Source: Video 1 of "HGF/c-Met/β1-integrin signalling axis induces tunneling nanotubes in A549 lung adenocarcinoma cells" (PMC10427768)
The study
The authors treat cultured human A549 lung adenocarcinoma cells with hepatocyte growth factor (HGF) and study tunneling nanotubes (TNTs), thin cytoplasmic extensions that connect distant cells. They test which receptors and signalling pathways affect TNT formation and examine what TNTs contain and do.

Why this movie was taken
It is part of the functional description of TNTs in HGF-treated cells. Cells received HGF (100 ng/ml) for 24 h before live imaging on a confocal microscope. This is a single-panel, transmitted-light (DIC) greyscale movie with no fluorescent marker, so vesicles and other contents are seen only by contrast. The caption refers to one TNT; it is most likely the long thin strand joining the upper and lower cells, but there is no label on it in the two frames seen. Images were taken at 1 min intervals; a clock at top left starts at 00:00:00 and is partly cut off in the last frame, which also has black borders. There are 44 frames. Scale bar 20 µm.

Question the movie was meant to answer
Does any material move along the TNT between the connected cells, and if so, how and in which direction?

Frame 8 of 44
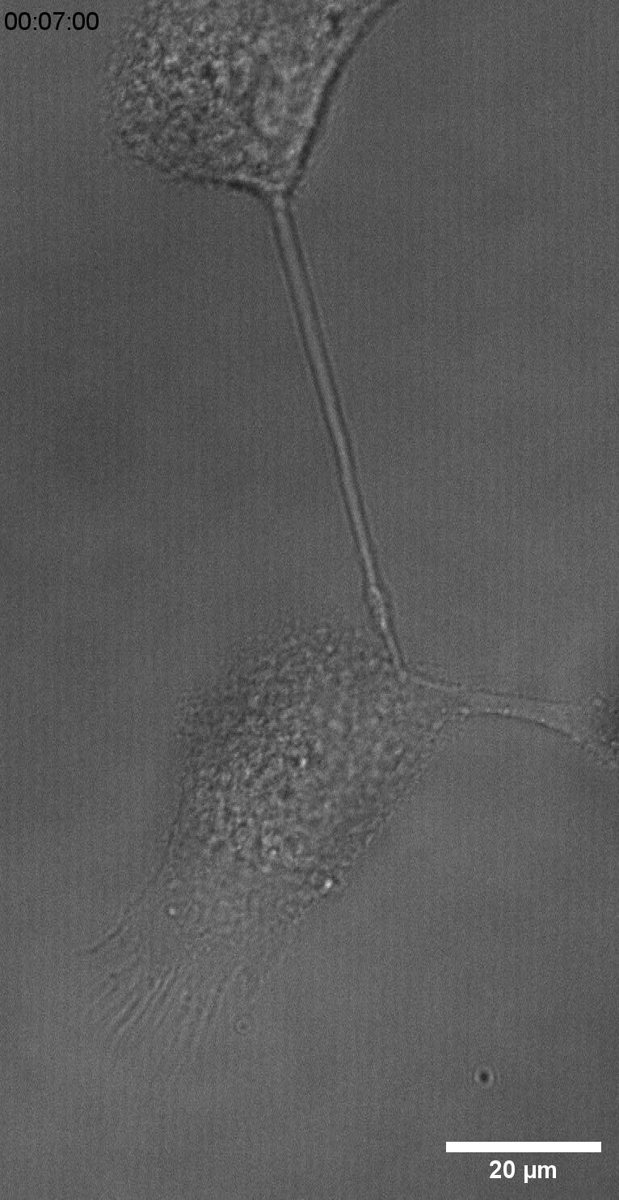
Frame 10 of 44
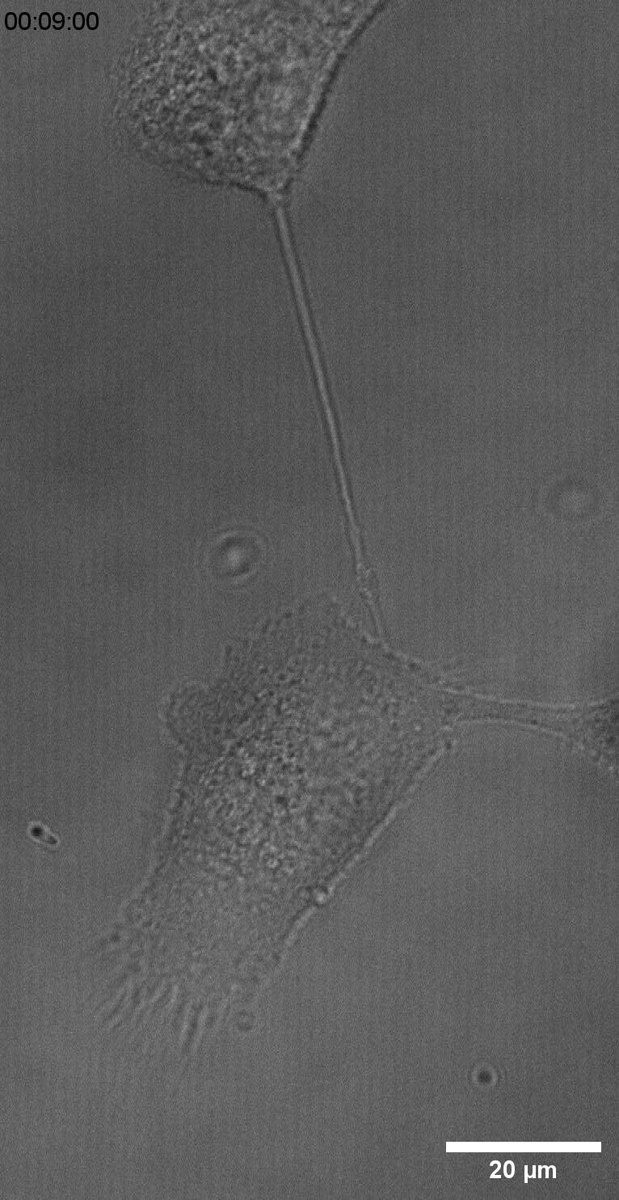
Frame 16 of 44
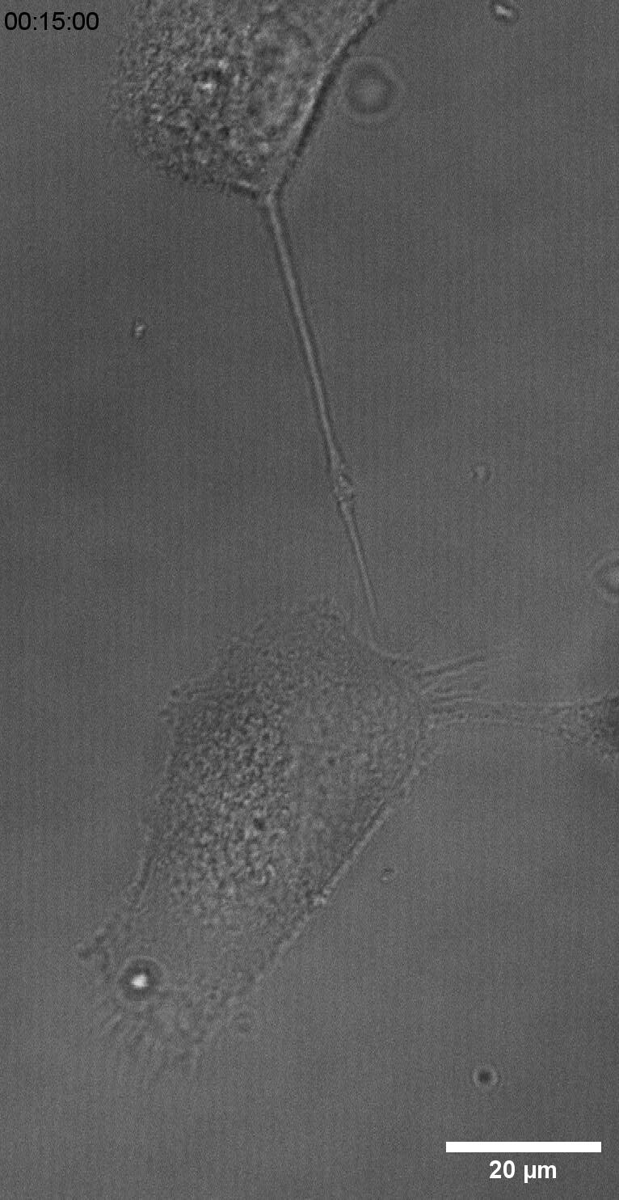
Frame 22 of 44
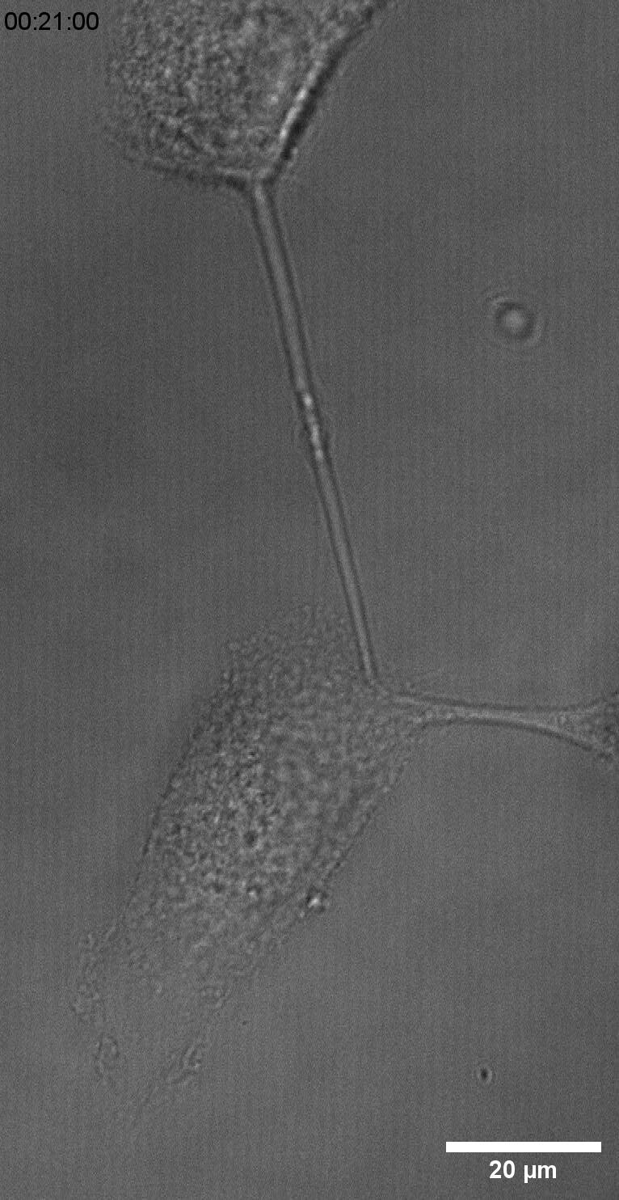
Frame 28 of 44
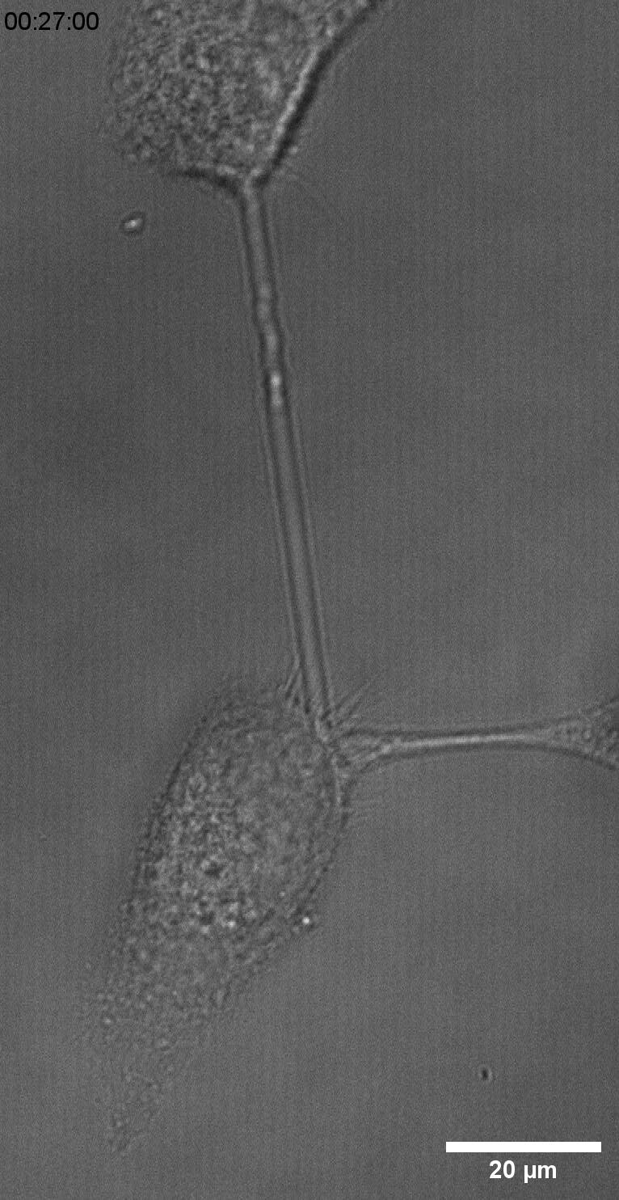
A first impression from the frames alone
One slow granule train crosses almost the whole TNT in one direction. Seen: a swelling near the lower cell resolves into several granules. These advance at roughly 1-4 µm/min relative to both attachments, do not visibly reverse, and disappear at the upper junction; no second train follows. Established: continuous kinesin or dynein runs are far faster, but slow organelle movement in TNTs has been reported. Inference: linked organelles hauled intermittently, or slow flow of cytoskeleton or cytoplasm. A single batch over about 30 min suggests a loading event rather than steady traffic. Neither origin inside the lower cell nor entry into the upper cytoplasm is shown.

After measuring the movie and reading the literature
Slow granules creep along a cell bridge
In one bridge between two lung cancer cells, a cluster of granules creeps one way at about 2 micrometres a minute, as the paper already shows; whether it is cargo hauled through the bridge or part of a moving strand cannot be told from this movie.

First, what is missing: this is one unlabelled event in one TNT at 1 min sampling. Whose membrane moves, and what pulls it, was not tested and cannot be here.

What is seen: a knot of granules starts at the lower cell's end of the strand and ends at the upper junction. It moves 50 µm in 27 min (frames 8-35), 1.85 µm/min, with no reversal in 29 steps (scale). It runs at about 1.6 µm/min, slows to 0.85 in frames 24-29, then speeds to about 3.5. The upper junction hardly moves and the lower base moves the other way, so drift is not the cause. The first reader's observation holds, with amendments: the swelling is visible from frames 3-6, a fainter swelling enters the upper cell's junction in frames 1-6, and the granules spread late. Origin inside the lower cell, entry into the upper cell and a 'loading event' are not shown.

How it moves is open. Faint marks ahead of the train move up at 1.8-1.9 µm/min in frames 11-24 and in two stricter windows. But only 4 of 10 such windows show significant upward motion, 5 show nothing and 1 says stationary (p=0.010); the p values are uncorrected, and the marks may be small granules. In sharp frames the tail is a frilly collar and frame 36 has a hook, as a retracting process end might look. The width test did not support that: the difference is about the taper already present. Behind the train there is no usable texture.

In the independent Video 2/3 recording, against fixed debris, one red bead moves left at 1.70 px/min, and two others and the lump move right at 2.1-3.0 px/min (86 px = 20 µm; 0.4-0.7 µm/min); one near the middle is slow (0.2-0.6). The cell ends also draw apart, so stretch may explain part of this. It shows slow motion, not the train: 0 of 3 other recordings show the train.

I lean weakly to a shared carrier (0.4) over single hauled organelles (0.3) and a retracting process end (0.2).

The source paper already reports the event: Fig 3A and Video 1 show 'two vesicles' travelling unidirectionally. The speed is ordinary; mitochondria in H28 TNTs have a median of 1.44 µm/min (PMC11035862). What is left is the speed profile, the granule spreading and the frilly tail, and a caution that the movie does not by itself prove cargo transfer.

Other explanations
1. Organelles hauled one by one with pauses shorter than the frame interval (the paper's vesicles), about 0.3. For: beads separate, speed changes, speed within the range for organelles in H28 TNTs (PMC11035862). Against: no reversals in 29 steps; marks ahead at roughly similar speed. Not excluded.
2. Ruffled trailing end of an upper-cell process reeled in along a strand from the lower cell, about 0.2. For: frilly collar, hook at f36, smooth shaft behind, one passage ending at the upper cell. Against: no width step beyond taper. Ahead is wider than behind by 0.17-0.35 µm in f8-26 (f10 fit failed), but a similar taper exists before the train, and the step is about 0-0.1 in f27-29. Beads spread, unlike a tip.
3. Material on the outer surface, about 0.08. For: side projections. Against: emerges at the lower base and stays on the strand, while floating debris leaves within minutes.
4. Midbody remnant in a post-division bridge, below 0.05; many beads; division history unknown.
5. Drift, focus or splicing as cause of the motion: rejected; they do alter apparent width.

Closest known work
Nearest opened: PMC10427768 (source; keyword passages and Fig 3): the same event. Left as new: speed and its phases, multiple spreading granules, frilly tail; these are descriptive.
PMC11035862 (opened by keyword): H28 mesothelioma TNTs; mitochondria 0.8-8.14 µm/min, median 1.435 (n=24); Nile Red puncta 0.76 (TNT1) and 4.86 µm/min (TNT2); bulging. Same slow speed; differs in labelled single organelles, cell line and 5 s sampling.
PMC9551289 (opened by keyword): HEK293 TNTs with N-cadherin and beta-catenin at the tip as a proposed anchor. Relevant to rival 2; no sliding tip in passages read.
PMC9806176 (opened by keyword): urothelial TNT mechanics; nothing comparable in passages read.
PMC6341166 and PMC2518865: search openings only, not opened.

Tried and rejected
Width step between two processes: apparent by eye in f12-16, not beyond taper (taper compared by reading the values, no formal test).
Whole-region texture correlation: inconsistent across lags; redone with nulls, still mixed.
Flow behind the train: texture SD 0.17-0.21 vs 0.15-0.19 off-strand. The apparent motion in f26-29 (-2.97 µm/min, p=0.030) also appears off-strand (-3.23), so it is an artefact.
Motion after f36: only near-zero fixed pattern, same off-strand.
Rigid train: rejected, beads spread.
Failed tracks: f38 centreline; Video 2 DIC feature at 700, which jumped onto debris.

